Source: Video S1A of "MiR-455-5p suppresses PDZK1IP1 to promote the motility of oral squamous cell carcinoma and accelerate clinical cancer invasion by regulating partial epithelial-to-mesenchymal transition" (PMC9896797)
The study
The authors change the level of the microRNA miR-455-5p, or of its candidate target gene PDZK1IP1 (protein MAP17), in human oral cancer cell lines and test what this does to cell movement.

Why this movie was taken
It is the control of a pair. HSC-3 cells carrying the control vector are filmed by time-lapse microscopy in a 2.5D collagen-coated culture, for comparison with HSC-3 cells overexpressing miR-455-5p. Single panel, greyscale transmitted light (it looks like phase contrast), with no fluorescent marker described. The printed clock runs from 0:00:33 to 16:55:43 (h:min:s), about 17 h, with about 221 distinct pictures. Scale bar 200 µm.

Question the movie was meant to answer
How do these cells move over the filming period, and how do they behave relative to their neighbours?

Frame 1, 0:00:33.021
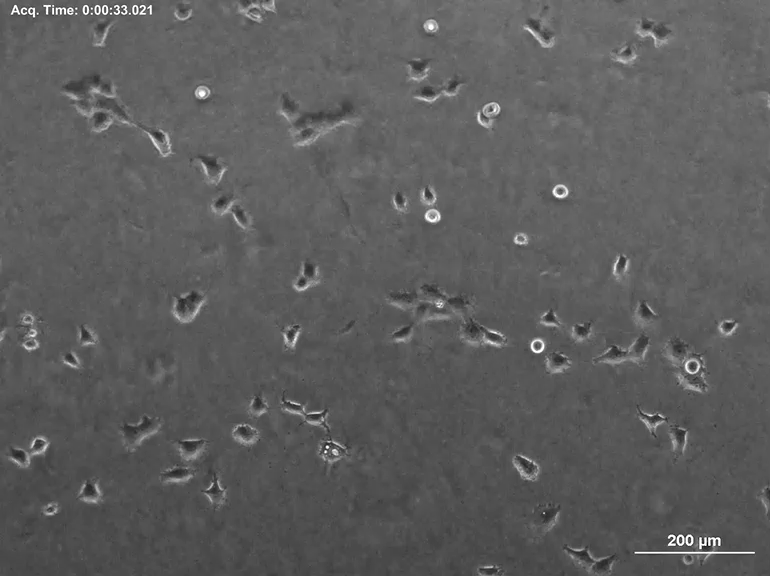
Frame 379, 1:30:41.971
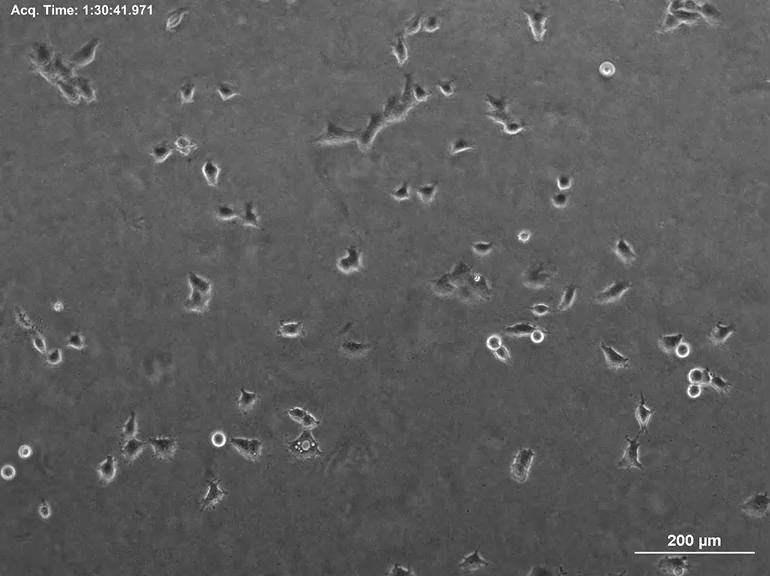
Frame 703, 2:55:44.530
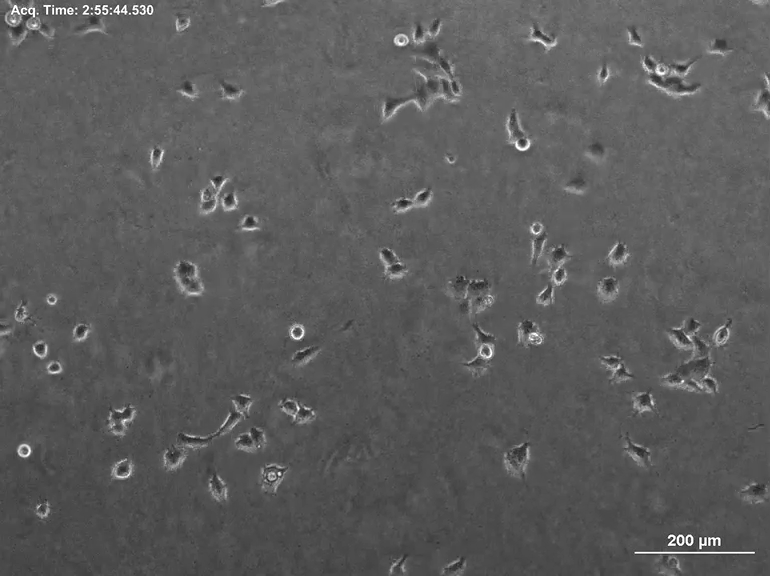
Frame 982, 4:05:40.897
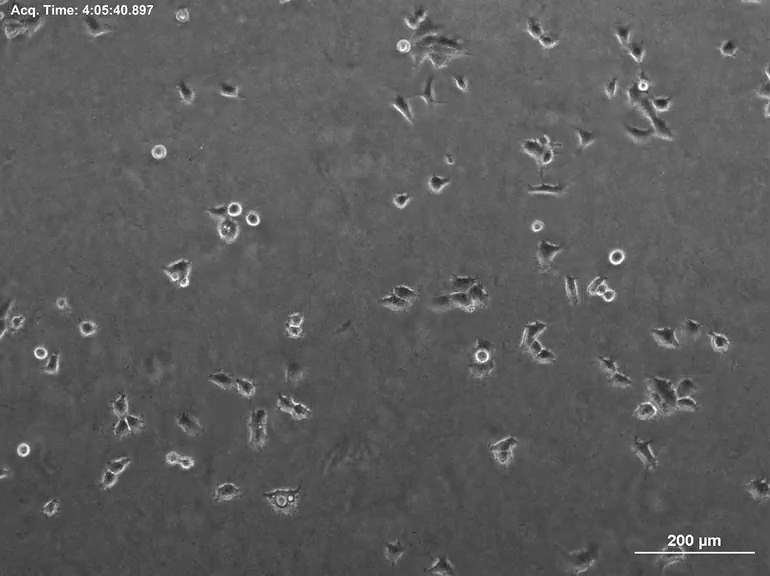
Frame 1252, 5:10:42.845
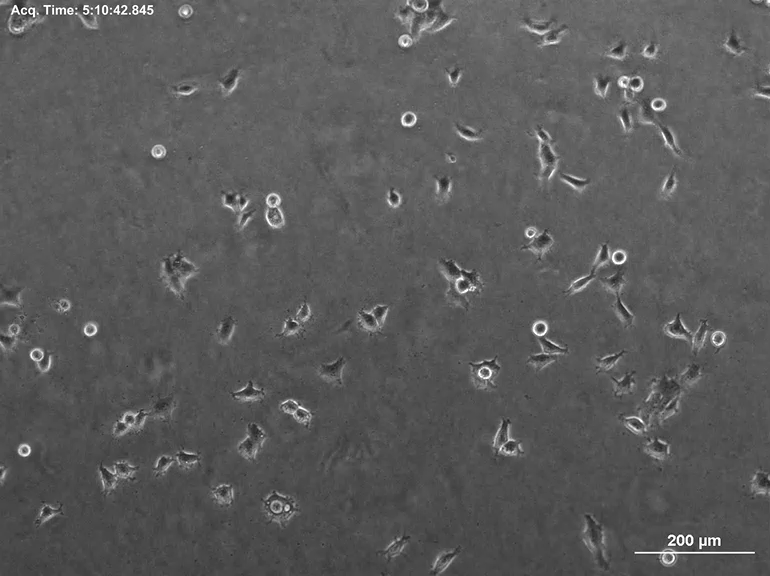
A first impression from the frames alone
One live cell carries growing vacuole-like bodies all through the movie and rounds late around the largest without visibly dividing. Seen: several rounded bodies are present at the start. The main one grows from about 10 to about 25 µm by 7:00, the cell still elongates, joins and leaves chains, rounds by 15:10 and remains undivided at 16:55 with the large body displacing it to one side. Inference: swollen vacuoles, perhaps macropinocytic or lysosomal, or an internalised cell. The late rounding may be mitosis obstructed by the large inclusion, or the start of decline. Growth over hours while motility persists makes it more than a dying cell.

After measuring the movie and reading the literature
A crawling cancer cell slowly fills with fluid
In one oral cancer cell of an untreated control film, a single internal bubble swelled from about 10 to 38 micrometres across over 13 hours while the cell kept moving, and the cell then rounded up, bubble to one side, without visibly dividing.

What cannot be tested comes first: with no fluid tracer, membrane marker, nuclear label or death dye, the nature of the body and the cause of the late rounding stay inferred. The claim concerns one cell, in 1 of 4 movies.

In the lower left of the HSC-3 control movie, a cell starts with a body about 10 µm across and several smaller bright vesicles. Fitted in every distinct picture, the main body widens almost linearly, about 2 µm per hour, to about 38 µm at 13 h; a second edge rule agrees for the first 7.5 h. The first reader's 25 µm at 7 h is correct but not the plateau. A second body also grows, less cleanly. Two controls are flat: a rounded neighbour, and a bright vesicle in the other HSC-3 movie, 8.4 µm at both ends of about 8 h. Drift of focus is thus not the cause, and carrying a vesicle does not by itself mean growth.

The cell keeps moving and changes contacts, with path 187, 150 and 122 µm in successive 5-h blocks: motility persists but wanes.

A swollen vacuole fits best: it begins among small vesicles, nears the grey of the medium and has a sharp rim. One measurement goes against free fluid. The interior pattern, though less stable than a fixed gel mark, is largely kept between pictures (0.83, falling to 0.65). Attached or settled material, rim shading or a remnant of an engulfed cell could explain that. Fusion may add to growth near 3.3 h but is unresolved.

At about 15.1 h the cell rounds abruptly, bright cytoplasm to one side and a clear lobe to the other; it still shifts at 16.9 h, undivided. This resembles decline more than mitosis. Yet of three rounded neighbours only one divided, after about 0.7 h, while two stayed round and undivided for the whole strip, so non-division is weak evidence. Decline is likely, not shown.

No second example was noticed in sampled views of the other three movies, but the automatic search failed its control, so rarity is unmeasured.

The source paper treats the culture as a migration assay. Fig. 5A shows this field with another cluster outlined; Fig. 1I-K is tracks only; the supplement text and video legends add nothing. The nearest paper opened describes a giant unilocular vacuole in detached, actin-disrupted cells, not in adherent ones; a review already notes spontaneous giant vacuoles. This is a well-resolved single case of a known kind.

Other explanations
1. Internalised cell or corpse (entosis, phagocytosis), about 0.15. For: persistent interior texture, specks. Against: several small bright bodies at the start, no inner cell outline, no engulfment seen, growth rather than shrinkage. Engulfment before filming is not excluded.
2. For the late rounding, obstructed or delayed mitosis, about 0.15 (raised). Comparison of 3 rounded neighbours: 1 of 3 rounds by frame 2122 and divides by 2290 (about 0.7 h); the other 2 stay round and undivided for at least 0.8 and 1.3 h, until the strip ends. The control cell of a check also stays round from 8.3 to 15.6 h. Hence 1.7 h without division does not by itself exclude mitosis or reversible rounding. Against mitosis: lopsided cytoplasm with lucent blebs, unlike these 3 neighbours.
3. Intracellular lumen or mucin, about 0.05; untestable.
4. Focus or halo artefact, below 0.02: two size controls flat.
5. Swollen nucleus, about 0.03: several bodies of the same kind; the nucleus itself is not identified, so not fully excluded.
6. Debris or a cell lying on top, below 0.03: moves inside the outline for 15 h and grows.

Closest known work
Nearest: PMC11542918 (opened, passages): giant unilocular vacuole by a macropinocytosis-like route; small vacuoles grow and merge into one, no cell inside. Differs: suspended mammary epithelial cells with actin depolymerised; adherent cells did not form it; it promoted survival. Left as new: growth in one adherent, moving, undrugged carcinoma cell, with a measured time course.
PMC5342458 (opened, passages): review stating that giant vacuoles in animal cells can develop spontaneously in vivo and in culture, and that irreversible vacuolisation can mark death. This makes the kind known.
PMC3118192 (opened, passages): drug-induced methuosis in glioblastoma; phase-lucent vacuoles enlarge, cells round and detach. Differs: drug, many vacuoles, days.
PMC4329815 (opened, passages): review of macropinocytic vacuolisation and death, mostly by oncogene or compound.
PMC7822940 (opened, passages): entotic vacuoles digest inner cells; background for rival 1.
PMC10803372, PMC8610251 (not opened, abstracts): PIKfyve loss enlarges endolysosomes.

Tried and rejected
First contour program gave no output and was rewritten. Ring search: a check printed nothing; the redesign failed its positive control, 1 of 24. Area- and volume-linear growth fit worse than diameter-linear (R2 0.93 and 0.86 against 0.98). Shifting specks as proof of free fluid: withdrawn after a check. Non-division as proof against mitosis: weakened after a check. A ringed cell in other2 is an out-of-focus spread cell without a growing body. Contours after 13.5 h not used for the rate. Searches for untreated-cell, microRNA and signet-ring precedents gave no closer match beyond those cited.

